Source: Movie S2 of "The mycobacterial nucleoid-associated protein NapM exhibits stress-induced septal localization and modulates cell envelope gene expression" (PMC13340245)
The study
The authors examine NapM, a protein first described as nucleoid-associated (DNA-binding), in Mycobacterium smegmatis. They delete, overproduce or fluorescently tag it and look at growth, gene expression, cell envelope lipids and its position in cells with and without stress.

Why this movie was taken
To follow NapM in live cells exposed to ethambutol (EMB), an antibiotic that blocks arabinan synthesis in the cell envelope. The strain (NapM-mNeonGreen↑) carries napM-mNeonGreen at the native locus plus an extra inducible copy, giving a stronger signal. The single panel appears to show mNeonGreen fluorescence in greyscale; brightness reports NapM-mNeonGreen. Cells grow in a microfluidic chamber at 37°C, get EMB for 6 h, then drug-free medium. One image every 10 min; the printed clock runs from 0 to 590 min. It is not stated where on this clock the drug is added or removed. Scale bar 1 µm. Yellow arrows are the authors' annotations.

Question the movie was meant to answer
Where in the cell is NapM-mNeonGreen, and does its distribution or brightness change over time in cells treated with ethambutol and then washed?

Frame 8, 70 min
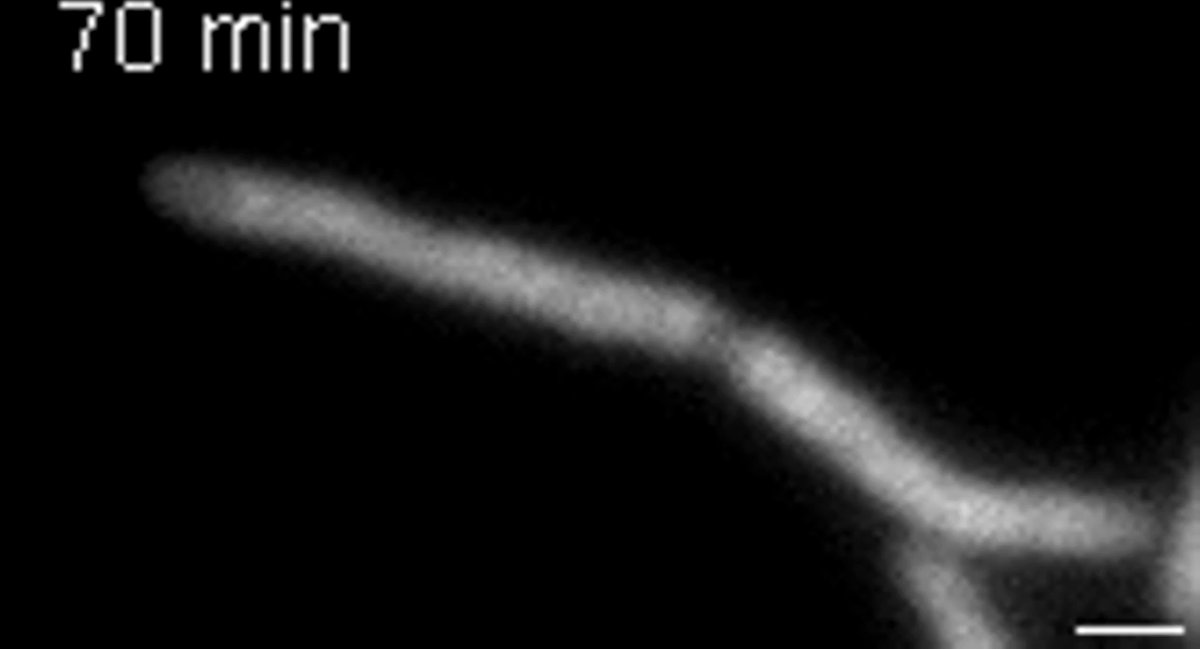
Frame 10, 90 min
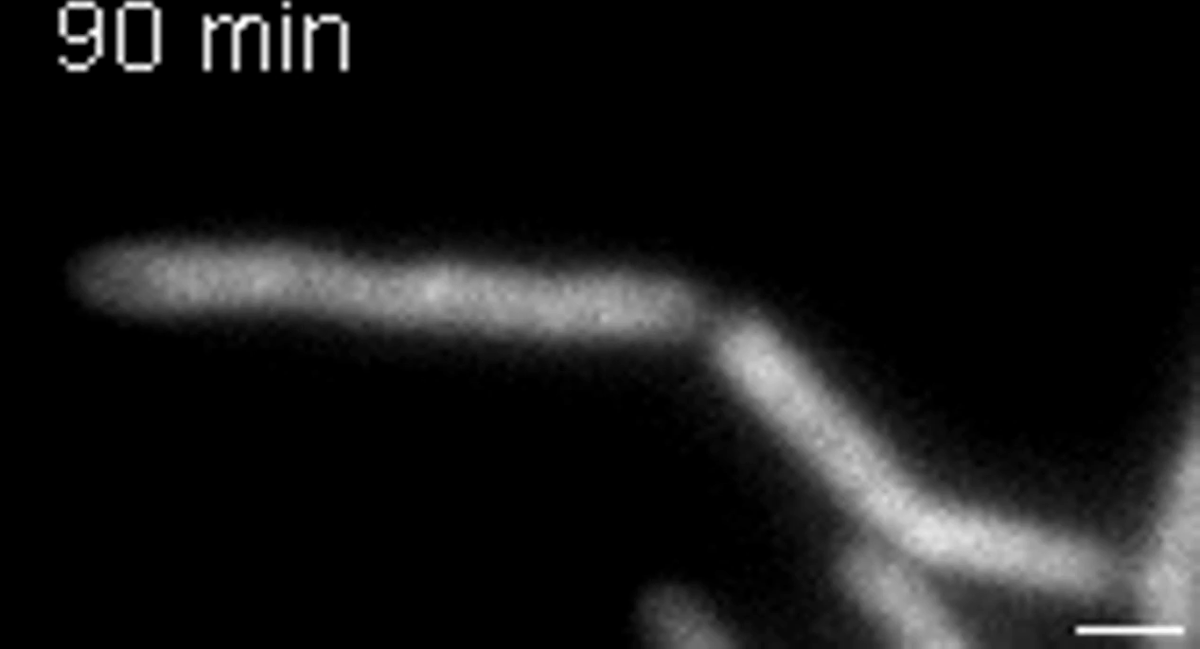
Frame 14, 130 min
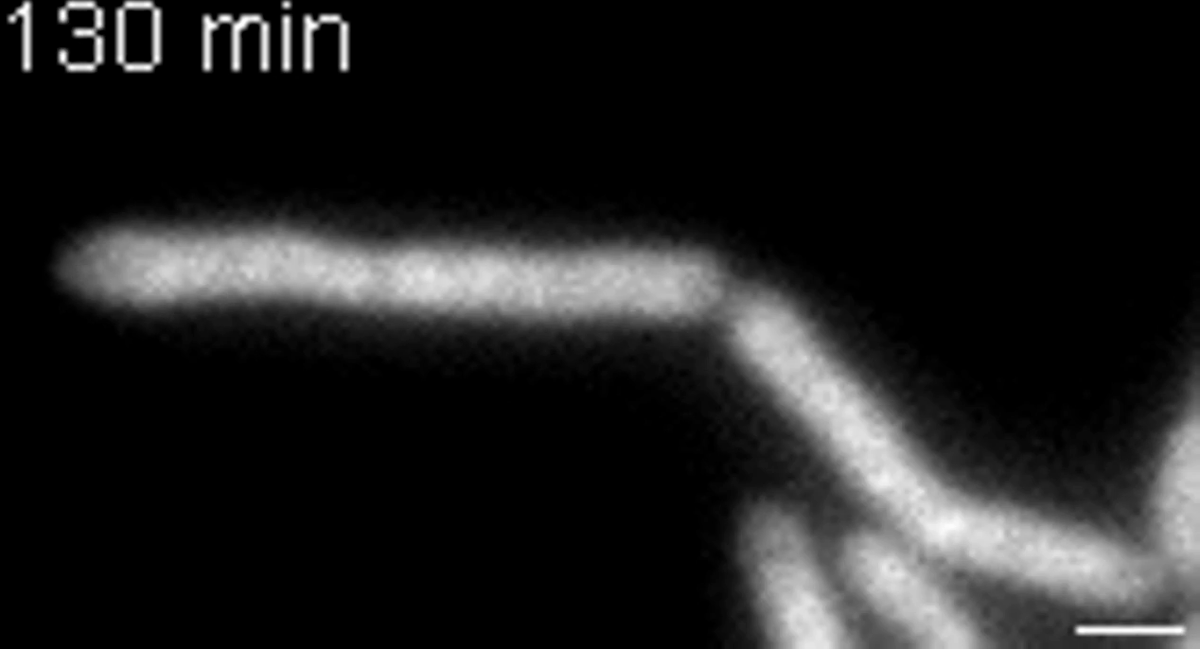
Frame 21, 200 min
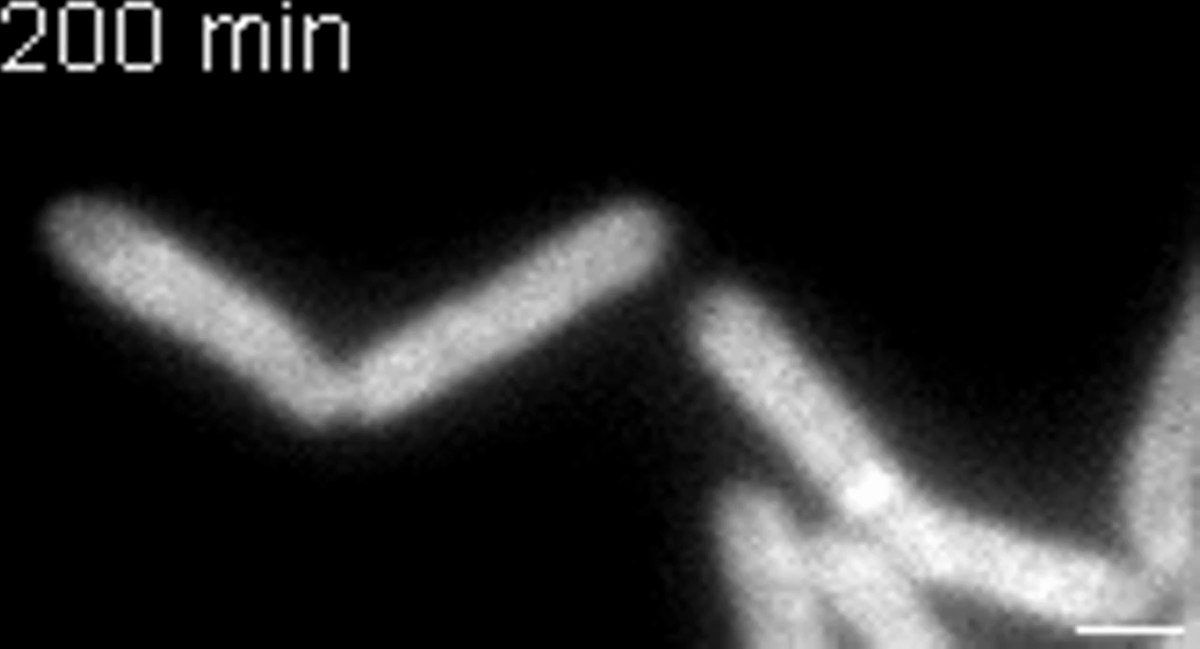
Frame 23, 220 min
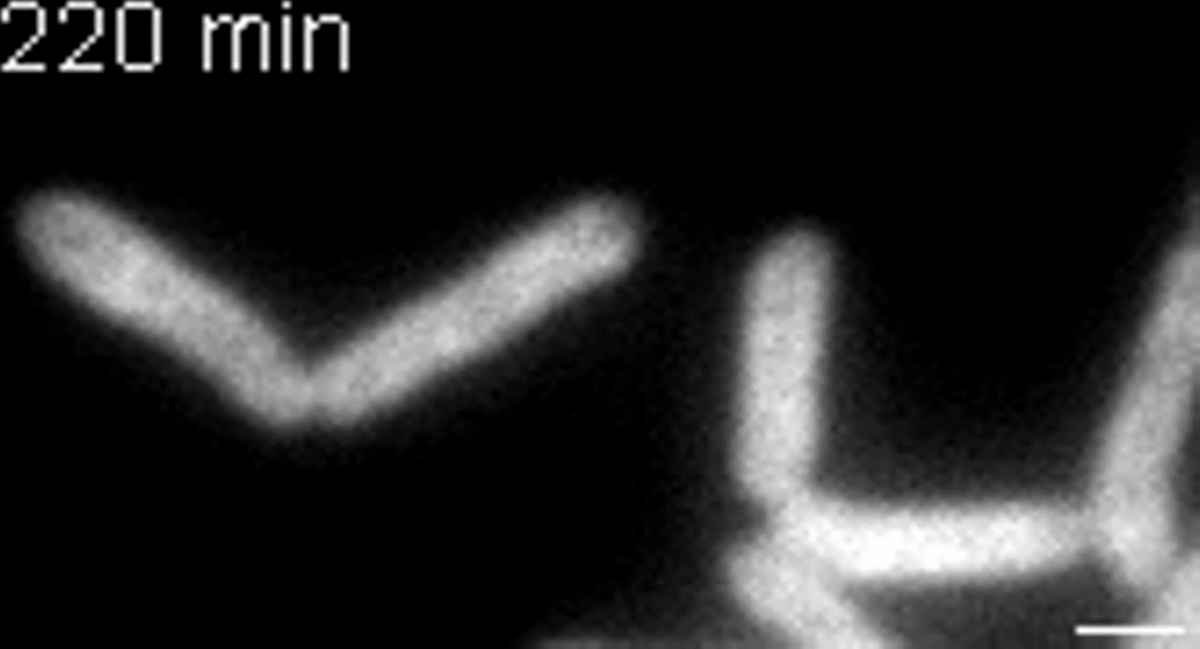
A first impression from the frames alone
NapM gathers at every later division site, but the first division shows only a gap. Seen: at 50-90 min the first division appears as a narrow signal gap without a focus. The next six divisions in the lineage are each preceded by a mid-cell NapM focus or band (from 160, 180, 350, 400, 440 and 470 min), which is gone once the cell has snapped. Established: NapM was first described as DNA-binding, which predicts nucleoid signal rather than septal enrichment. Inference: NapM may be recruited to the septum, or to DNA trapped beside it, when arabinan synthesis is blocked. A normal cell-cycle behaviour missed in one early, dimmer division is also possible, and a companion movie hints at some enrichment at a division site without drug.

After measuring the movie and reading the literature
NapM gathers at division sites under ethambutol
In one bacterial family exposed to the antibiotic ethambutol, the protein NapM collected at the division wall before all six later divisions but not before the first, whose gap was already visible 20 minutes after the drug arrived; this septal gathering is the published paper's own headline result.

What this cannot test comes first: no matched untreated movie, free-tag control or DNA marker was available, so cause and mechanism rest on the source paper. What can be tested is whether the foci are there.

Mycobacteria build a cross-wall and then snap apart. In this one lineage NapM-mNeonGreen brightens at the division site before 6 of 6 later divisions and 0 of 1 first divisions. Before the first, nothing near the future split exceeds its surroundings by more than 8% at 0-30 min; the site is then a gap, 0.72 of flank at 50 min and 0.49 at 90. The later foci peak at 1.22, 1.15, 1.37, 1.41, 1.57 and 1.53, against chance maxima of 1.08-1.20. The first two do not stand out in single frames, but their four-frame means (1.17, 1.13) exceed anything earlier in the same windows (1.09, 1.04). Five foci last until the frame before the snap is seen; one disappears 20 min before it, as the daughters abruptly differ in brightness by 32%. I infer sealing of the compartments; a tilt of the cell is possible.

Timing explains the first division without new biology. The drug label is at 30 min, the gap at 50 min, and the mean NapM dwell in this strain is 50 min, so that septum was probably laid down before the drug acted. This is inference from one cell. The washout label at 510 min implies 8 h of drug, not the 6 h in the legend.

The paper's title states the main result, and its text quantifies it with septal markers, DivIVA colocalisation and a two-hybrid interaction. Fig S13 extends it to triclosan, so a link to arabinan blockade specifically is too narrow. DNA trapping remains untested.

Results against or complicating this: pooled DivIVA spots in Movie S3 show no NapM enrichment after drug (0.99 against null 1.11), though that test also misses known foci. In S3's drug-free stretch, 1 of 2 measurable divisions has a moderate NapM peak (1.25-1.33 averaged over 80-120 min; but 1.04 and 0.89 at 60-70 min). The other has none (0.93-1.13). That leaves drug-free septal NapM possible but weakly supported, in a strain with extra DivIVA. Scoring many untreated divisions without the extra copy would decide it.

The observation is real, and it is the source paper's own finding.

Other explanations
1. Normal cell-cycle behaviour seen better as NapM rises. About 20% that it contributes substantially. For: median cell brightness rises 107 to 165; early foci are weaker than late ones; 1 of 2 drug-free S3 divisions has a peak of 1.25-1.33. Against: division 1 has nothing above 1.08 at 0-30 min; the other drug-free S3 division has 0.93-1.13 at a strong DivIVA band; the paper reports diffuse signal without drug (n=100).
2. DNA trapped at the septum. About 5-8%. For: NapM binds DNA. Against: several sites are narrow cross-bands; DivIVA interaction. No DNA channel, so not excluded.
3. Optical or tag artefact. About 5%. Against: the bands come and go with division and recur, by eye, in the native-locus strain. The overproducing strain carries a strong inducible load (21-37 times uninduced, Fig S12). No free-tag septal control found in the text searched.
4. Division 1 differs through cell age or growth stage. Cannot be tested with one cell.

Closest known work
Nearest: PMC13340245 (source, opened): same movie and same claim, with larger n. What is left as new: only the note that this cell's first division fits pre-drug septation, one focus lost 20 min before the snap, and an ambiguous drug-free cell.
PMC6377630 (opened, passages): napM is induced by ethambutol and other drugs in M. tuberculosis and antagonises DnaA; no septal position in the passages found.
PMC8233713 (opened, passages): another nucleoid-associated protein, Rv3852, binds Wag31/DivIVA; concerns poles, not stress-induced septal foci.
PMC10714820 (opened, passages): PapM, a TetR-like protein, binds DivIVA and affects mid-cell DivIVA timing; different protein, not drug-dependent.

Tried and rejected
Pooled DivIVA spots before and after EMB in S3: means 1.05 and 0.99 against nulls 1.10 and 1.11; no enrichment, but it fails to recover known foci because of junctions and crowding, so it proves neither presence nor absence. Automatic midline failed at frame 4 (caption) and wandered at frames 17 and 19; replaced by hand-seeded paths with overlay check. S1 foci were not counted: the smart LUT is a colour table, and no drug label was seen in the frames viewed. The idea that septal NapM is general without drug was narrowed after the second drug-free cell came out negative. Two sisters snapping in the same interval (550-560 min) was noted, not pursued.

